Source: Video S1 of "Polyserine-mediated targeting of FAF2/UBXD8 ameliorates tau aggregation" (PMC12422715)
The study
The authors fuse candidate proteins to a polyserine motif and a Halo tag, express them in cultured cells, and test what they do to tau after cells are exposed to tau seeds.

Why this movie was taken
It is the control with Halo tag alone, with no candidate protein and no polyserine. Cells are HEK293T tau biosensor cells, stably expressing the tau repeat domain (P301S) fused to CFP and YFP. They were transfected with the Halo plasmid 24 h earlier; Cy3-labelled fibrils of recombinant tau (seeds) were added with a transfection reagent just before imaging. Labels: nuclei (Hoechst), tau-YFP, Halo (JF646 ligand) and Cy3 seeds. Colours are not stated for this movie; in the paper's fixed-cell images nuclei are blue, tau-YFP green and Halo magenta. The seed colour is unsure. Single panel, spinning disk confocal, one frame every 10 min for 18 h; printed clock 00:00 to 18:00 (h:min). Scale bar 5 µm.

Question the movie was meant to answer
In cells expressing Halo alone, where are the added seeds and the cell's own tau-YFP over time, and does the distribution or brightness of tau-YFP change?

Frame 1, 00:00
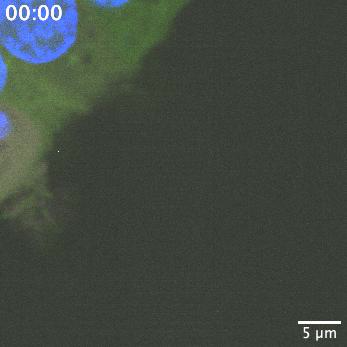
These HEK293T cells are a reporter for seeded tau aggregation. They make the tau repeat domain carrying P301S, a mutation that favours aggregation, fused to YFP (and CFP). Unseeded, this fragment stays soluble, so its fluorescence is diffuse. From other work, a fibril that reaches the cytosol can template this pool: monomers add to its ends in the amyloid fold, and diffuse tau-YFP is drawn into bright, lasting inclusions. The transfection reagent helps fibrils cross the membrane, usually by endocytosis and escape. Halo alone should neither bind tau nor recruit it to seeds, so this control gives the baseline.

At the start, the tau pool looks soluble: tau-YFP fills the cytoplasm at the edge of a cell cluster smoothly, without bright inclusions, thinning toward the spread margins. Small dark patches are probably vesicles or organelles that exclude it. The nuclei have smooth outlines and textured chromatin, with no sign of condensation. One cell at the lower edge of the cluster has a diffuse mixed signal, probably Halo together with tau-YFP, suggesting that transfection varies between neighbours. No seed can be identified with confidence on or in the cells; the pinpoint just outside the margin is small enough to be a detector pixel. Much of the field is cell-free substrate the cells could spread onto.

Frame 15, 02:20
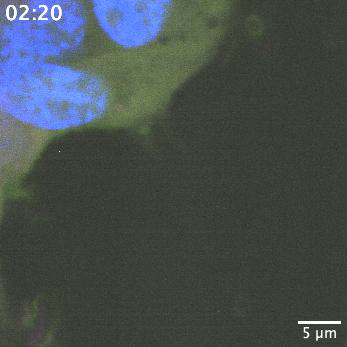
The cells are rearranging while their tau stays soluble. Tau-YFP remains smooth throughout the cytoplasm, with no lasting bright inclusion, so seeding has not visibly begun in this plane. A faint speck beside the central nucleus could be a seed in a vesicle, but no tau-YFP has gathered around it.

The upper cells advance onto free substrate, and one nucleus shifts roughly 10 µm, mostly after 01:10, probably carried by actomyosin-driven cell movement and crowding. The lower margin instead ruffles and pulls back, shedding or extending thin membrane structures. Nuclei keep their textured chromatin, without the condensation expected of dying cells.

A bright particle is on the cell-free substrate by 00:10, dims and brightens again by 00:40-00:50, then fades to a dim ring by 01:30. It is probably a seed complex, since no cell is there to supply tau-YFP or Halo, and the ring and flicker suggest that it rocks through the focal plane rather than dissolving. The pinpoint stays fixed as cells move past it, which supports a detector pixel.

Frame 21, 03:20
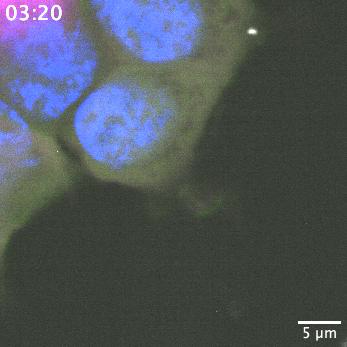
The cluster keeps spreading while its tau stays soluble. Tau-YFP remains diffuse in every cell in view, with no lasting inclusion, and its level hardly changes. The duller mixed signal of the cytoplasm comes from Halo, which has been rising slowly in the outer cells since the start; this fits a plasmid still being expressed, or ligand still labelling the protein.

The central nucleus travels about 9 µm outward, fairly steadily, and rounds up as it clears its neighbour, suggesting relief from crowding as its cell moves. Thin protrusions come and go at this cell's leading corner, consistent with active membrane exploration. The lower cell, which had been retracting, now spreads too; its nucleus comes into view, and a narrow cleft separates it from the central cell. Strong Halo signal enters from a neighbour at the cluster's upper edge, confirming uneven transfection.

A compact, very bright particle appears at the outer cell margin only at 03:20. It may be a seed complex arriving from the medium. No tau-YFP visibly gathers around it, and whether it is bound or internalized is unclear.

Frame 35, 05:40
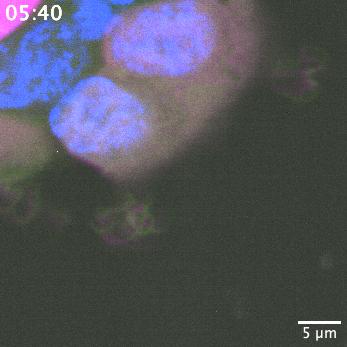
The tau-YFP pool stays soluble while Halo keeps accumulating in the outer cells. Their cytoplasm and nuclei gain Halo signal steadily, without a sudden onset, until it is plain by 04:30; this is consistent with a small, non-binding protein spread through both compartments. Tau-YFP itself hardly changes in the same cytoplasm, and the cell between them and the very bright Halo neighbour gains little Halo, which argues against YFP bleaching or glare. Tau-YFP forms no lasting inclusions, so the added Halo is not gathering it.

The bright marginal particle leaves at most a faint speck by 03:40 and is gone by 04:10. It probably detached or left the plane, so uptake remains unproven.

Outward spreading has stalled: the central nucleus moves back about 3 µm, the cleft below it narrows, and the lower cell withdraws, mostly after 04:50. Ruffles or thin protrusions keep changing around the margin; the channels do not quite coincide on them, probably because they move between exposures. Nuclei show no condensation.

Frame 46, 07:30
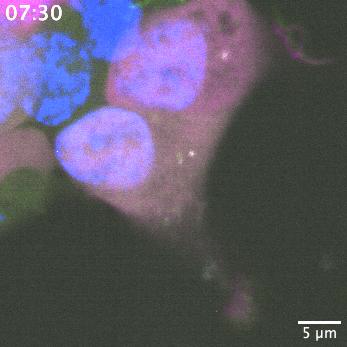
The outer cells now contain small cytoplasmic puncta, most of them probably internalized seeds. A faint focus beside the central nucleus appears by 06:40 and moves with the cell; by 07:20-07:30 two or three points lie near it, and their signal matches the particle seen earlier on bare substrate, with at most a little added tau-YFP. The upper cell carries a similar point at 06:50-07:00 and again at 07:20-07:30. Surrounding tau-YFP stays diffuse without clear depletion, so any templating is still slight, as expected if these seeds are newly arrived or still enclosed in vesicles. Dark vacuoles that exclude tau-YFP and Halo enlarge or enter focus in the upper cell from 06:50, possibly endosomes swollen by the transfection reagent.

Halo continues to rise in the outer cells' cytoplasm and nuclei, remaining diffuse.

Outward movement resumes: the central nucleus travels roughly 4 µm, and its cell's ruffling front narrows into a long protrusion. The fixed pinpoint now overlies this nucleus, so it is not a nuclear inclusion.

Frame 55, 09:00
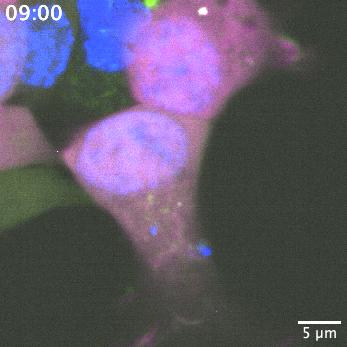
A Halo-poor neighbour behind the upper cell is probably converting its tau, the first cell here to do so. A compact, very bright tau-YFP body comes into view beside its nucleus from 08:10; it is cut off, so its beginning is unseen. It shows none of the Halo that fills the upper cell, which favours the Halo-poor cell as its owner. That cell's nucleus loses tau-YFP, mostly after 08:10, while another Halo-poor nucleus changes much less, and the cytoplasm it spreads from 08:20 is dim with fine tau-YFP puncta. Together these fit templating that drains the soluble pool, although thin cytoplasm would also look dim.

In the central cell, small foci beside the nucleus are dominated by tau-YFP by 09:00, unlike the seed-like points of 07:30, so early assemblies are probably forming. The upper cell's point strengthens by 07:40 and persists to 09:00. It looks like a seed and gathers no visible tau-YFP; other points there come and go.

Halo continues to rise without collecting in foci. Small Hoechst-positive bodies appear in and against the central cell's process from about 08:00, probably transfection DNA complexes or debris, since its nucleus looks intact. This cell pulls away from the cluster: its nucleus stretches and advances about 3 µm.

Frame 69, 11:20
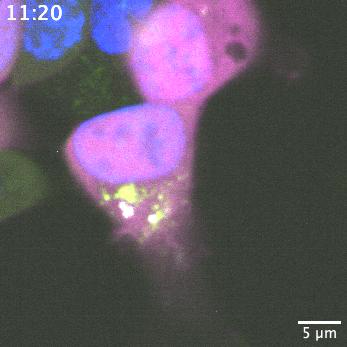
The central cell is now forming tau-YFP inclusions. Its small tau-rich foci beside the nucleus persist, and their brightest area grows from about 0.1 µm² at 09:50 to 1 µm² at 10:30 and 5 µm² at 11:20, the largest nearly 3 µm across. Growth in place suggests templating or coalescence, although lysosomal accumulation of fluorescent material could look similar.

Large, very bright seed complexes appear at this cell's front from 09:20, first beside the Hoechst-positive bodies, perhaps because the lipid reagent binds both DNA and fibrils. One cluster moves about 3 µm closer to the nucleus, mostly between 09:50 and 10:10. Another is near the front by 09:50 and comes about 10 µm inward by 10:40, consistent with capture and endosomal transport. Tau-YFP edges this second complex by 10:50 and a second group of foci then builds against it, as local templating predicts. The first group predates the large complexes, so the smaller seed-like points seen earlier may have started it.

The Halo-poor neighbour's body extends toward the upper cell by 10:10, then blurs and leaves the plane. Its nucleus has stopped losing tau-YFP, so its conversion is probably nearly complete.

Halo rises diffusely, and the central nucleus contains no inclusion. The cell's long front has thinned and retracted. The upper cell's seed-like body comes and goes at the edge of view, while a vacuole nearby has enlarged.

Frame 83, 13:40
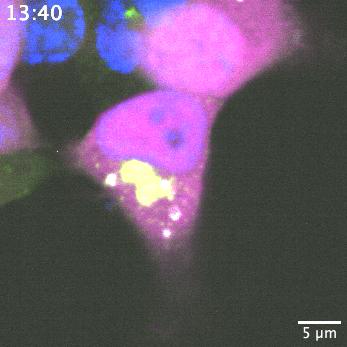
The central cell is now converting its soluble tau into one large inclusion. Its two groups of tau-YFP foci enlarge fastest of the whole movie so far, from about 5 µm² at 11:20 to 14 µm² at 12:10, when they join into a body about 7 µm long. Growth then slows and is nearly flat from 12:50, at about 17 µm², though saturation could hide further gain. Meanwhile its nucleus loses about two fifths of its displayed tau-YFP channel signal, while the upper neighbour's falls by less than a tenth. Halo cannot account for this, because the tau signal itself falls. Diffuse tau-YFP is probably leaving the nucleus as cytoplasmic templating drains the shared pool, which weakens the lysosomal explanation. The inclusion presses a dent into the nucleus, suggesting a stiff mass.

Probable seed complexes remain as distinct bodies beside or within the inclusion, while others appear intermittently at the cell's front. Halo stays diffuse and is no stronger in the inclusion's core than the surrounding cytoplasm would explain.

The Halo-poor neighbour's large body is out of the plane, but a smaller tau-YFP focus shows at its nuclear edge, clear from 12:40; it may lie above or below the nucleus. Small puncta appear in the Halo-poor lower cell by 13:20. Visible Halo therefore seems unnecessary for tau assembly.

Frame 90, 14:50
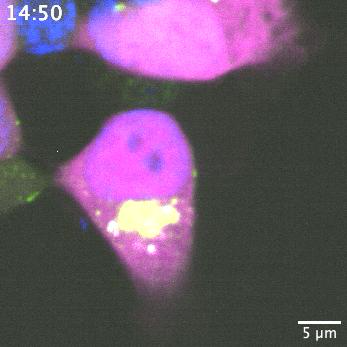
The central cell's tau-YFP inclusion has nearly stopped growing, probably because little soluble tau remains to recruit. It stays about 7 µm long, though saturation could hide added density. Its two lobes have settled into a more compact mass, and the nucleus remains poor in tau-YFP relative to its upper neighbour, as expected if templating has drained the pool. One probable seed cluster stays beside the inclusion and another within it, while those toward the front come and go.

The cell remains motile: its last thin link to the upper cell breaks by 14:00, after which its rear rounds and its nucleus moves about 3 µm away, the inclusion travelling with it. The nuclear dent relaxes to a flat contact, so cell tension and crowding probably contributed to it.

Marginal tau-YFP puncta brighten in the Halo-poor lower cell from 14:20, with an elongated one at its edge by 14:50, suggesting small assemblies or bound debris. The strongly Halo-positive upper cell shows no comparable large inclusion, and Halo stays diffuse, so Halo level does not track aggregation here.

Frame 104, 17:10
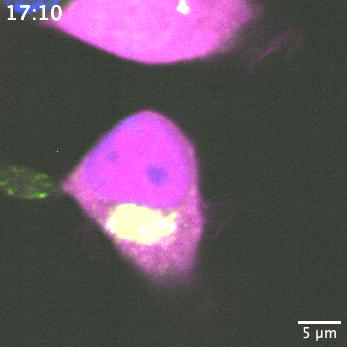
The central cell's tau-YFP inclusion has matured into a stable mass, with little soluble tau probably left to recruit. Its tau-rich core scarcely grows. The slight lengthening, to about 8 µm, comes mainly from bright probable seed complexes along its edges. These shift around it throughout; the last separate one, still toward the front at 16:50, is gone by 17:10, having joined the mass or left the plane. The nucleus stays tau-poor but uncondensed, so this burden is not visibly killing the cell. Net movement has stalled, although ruffles persist.

The Halo-poor lower cell thins to a narrow process as its tau-YFP becomes increasingly punctate, clearest from 16:00, mostly along its margins. This could be small assemblies, or adherent or vesicular material made conspicuous as the cytoplasm thins.

The Halo-rich upper cell shifts outward and gains a bright particle by 16:50, about 1.5 µm across at 17:10: a candidate seed complex, without demonstrated tau recruitment. Halo otherwise remains diffuse.

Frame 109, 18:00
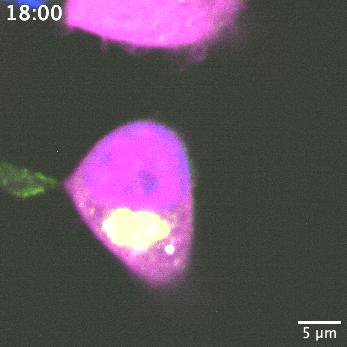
The central cell ends the movie with its tau-YFP in one stable cytoplasmic inclusion, nearly 8 µm long. Its lack of clear growth fits a largely exhausted soluble pool, as does the nucleus, now about as poor in tau-YFP as that of the neighbour that converted earlier. Bright probable seed complexes separate from the mass by 17:20 and move around it; one remains apart at 18:00. The earlier suggestion that the last separate complex had joined the mass is therefore weakened: some complexes probably stay in mobile vesicles, drifting through the focal plane, rather than fusing with the tau. Small cytoplasmic puncta could be further assemblies or lysosomes.

The Halo-poor lower cell still carries tau-YFP puncta and short streaks, mostly along its margins, but the diffuse tau-YFP between them has not fallen. If these are assemblies, they have taken up little of its pool. The upper cell retracts from view with its bright particle, leaving its fate unknown.

Halo remains diffuse, apart from exclusion from probable nucleoli. The inclusion's core holds no more Halo than the cytoplasm beside it, as in fixed biosensor cells, where Halo alone is not enriched in tau aggregates (PMC9934293). The seed complexes are saturated, so Halo on them cannot be judged. Halo alone therefore did not prevent a large cytoplasmic inclusion here, though only this cell was seen converting from start to finish.

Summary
In these cells, soluble tau-YFP is a substrate that a fibril reaching the cytosol can template into an inclusion. For the first hours tau-YFP stayed diffuse and steady while the cells spread, and Halo rose gradually through cytoplasm and nuclei from the start. Small seed-like points lay beside the central cell's nucleus by 07:20-07:30, and foci dominated by tau-YFP followed by 09:00. A Halo-poor neighbour probably converted first: a bright tau-YFP body came into view beside its nucleus from 08:10, while that nucleus lost tau-YFP until about 10:00 and its cytoplasm turned granular. Large seed complexes reached the central cell's front from 09:20 and moved inward; by 10:50 tau-YFP was building against one of them. The central inclusion grew fastest from about 11:20 to 12:10, when its two groups merged into a body about 7 µm long, and was nearly flat after 12:50, remaining nearly 8 µm long at 18:00. Over the same period its nucleus lost tau-YFP while a neighbour's barely changed, as expected if cytoplasmic assembly drains a shared pool. The cell moved and ruffled with an uncondensed nucleus, so the inclusion was not visibly lethal within about five hours. Halo remained diffuse.

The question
Largely answered for one cell. Tau-YFP goes from diffuse (00:00, 05:40) to small cytoplasmic foci (09:00), then one bright perinuclear inclusion (14:50, 18:00), while the nucleus becomes tau-poor. No inclusion forms inside that nucleus by 18:00; in the same reporter line, nuclear aggregates follow cytoplasmic ones (PMC12934672), so later ones are not excluded. Seeds appear first outside cells, then as small points in the cytoplasm, then as large complexes beside, within and apart from the inclusion. Their signal matches particles lying on cell-free substrate and differs from tau-YFP and Halo, and a related study displays its labelled seeds the same way (PMC12926022), so the identification is probable. Halo in the inclusion's core does not exceed that in the surrounding cytoplasm; on the saturated seeds it cannot be judged. Saturation and focus prevent measuring the inclusion's true brightness. One cell is followed through conversion and a second only in part, so the movie gives no frequency and cannot show whether Halo alters seeding.

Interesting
1. Two kinds of start appear in one cell. Small seed-like points preceded the first tau-YFP foci, and the second group grew against a large complex that had just arrived. Small fibrils may start templating, with large complexes adding new sites. Moderate confidence in the order, low in the cause. Test: faster three-dimensional imaging with separate channels and single-seed tracking.

2. The nucleus lost tau-YFP as the cytoplasmic inclusion grew, and an earlier loss accompanied the neighbour's bright body. In the paper's polyserine movie, a converting cell's nucleus darkens too, while an unconverted one keeps its tau-YFP for over 13 h, so bleaching is an unlikely cause. Exchange between compartments could let one inclusion deplete both and limit its own growth. Moderate to high confidence in the loss. Test: photobleach the inclusion and nucleus to measure exchange.

3. Some bright complexes stayed mobile and separate beside the inclusion, and the Halo-rich upper cell carried seed-like bodies for hours without a visible large inclusion, though it left view. Many seeds may remain enclosed in vesicles, making escape the limiting step. Tau seeds can reach the cytosol through damaged endomembranes (PMC5818177), but a recent study argues that endocytosis is not required for seeding (PMC13671035). Low confidence. Test: label endosomes and lysosomes, add a galectin reporter of membrane damage, and compare seeding with and without the transfection reagent.

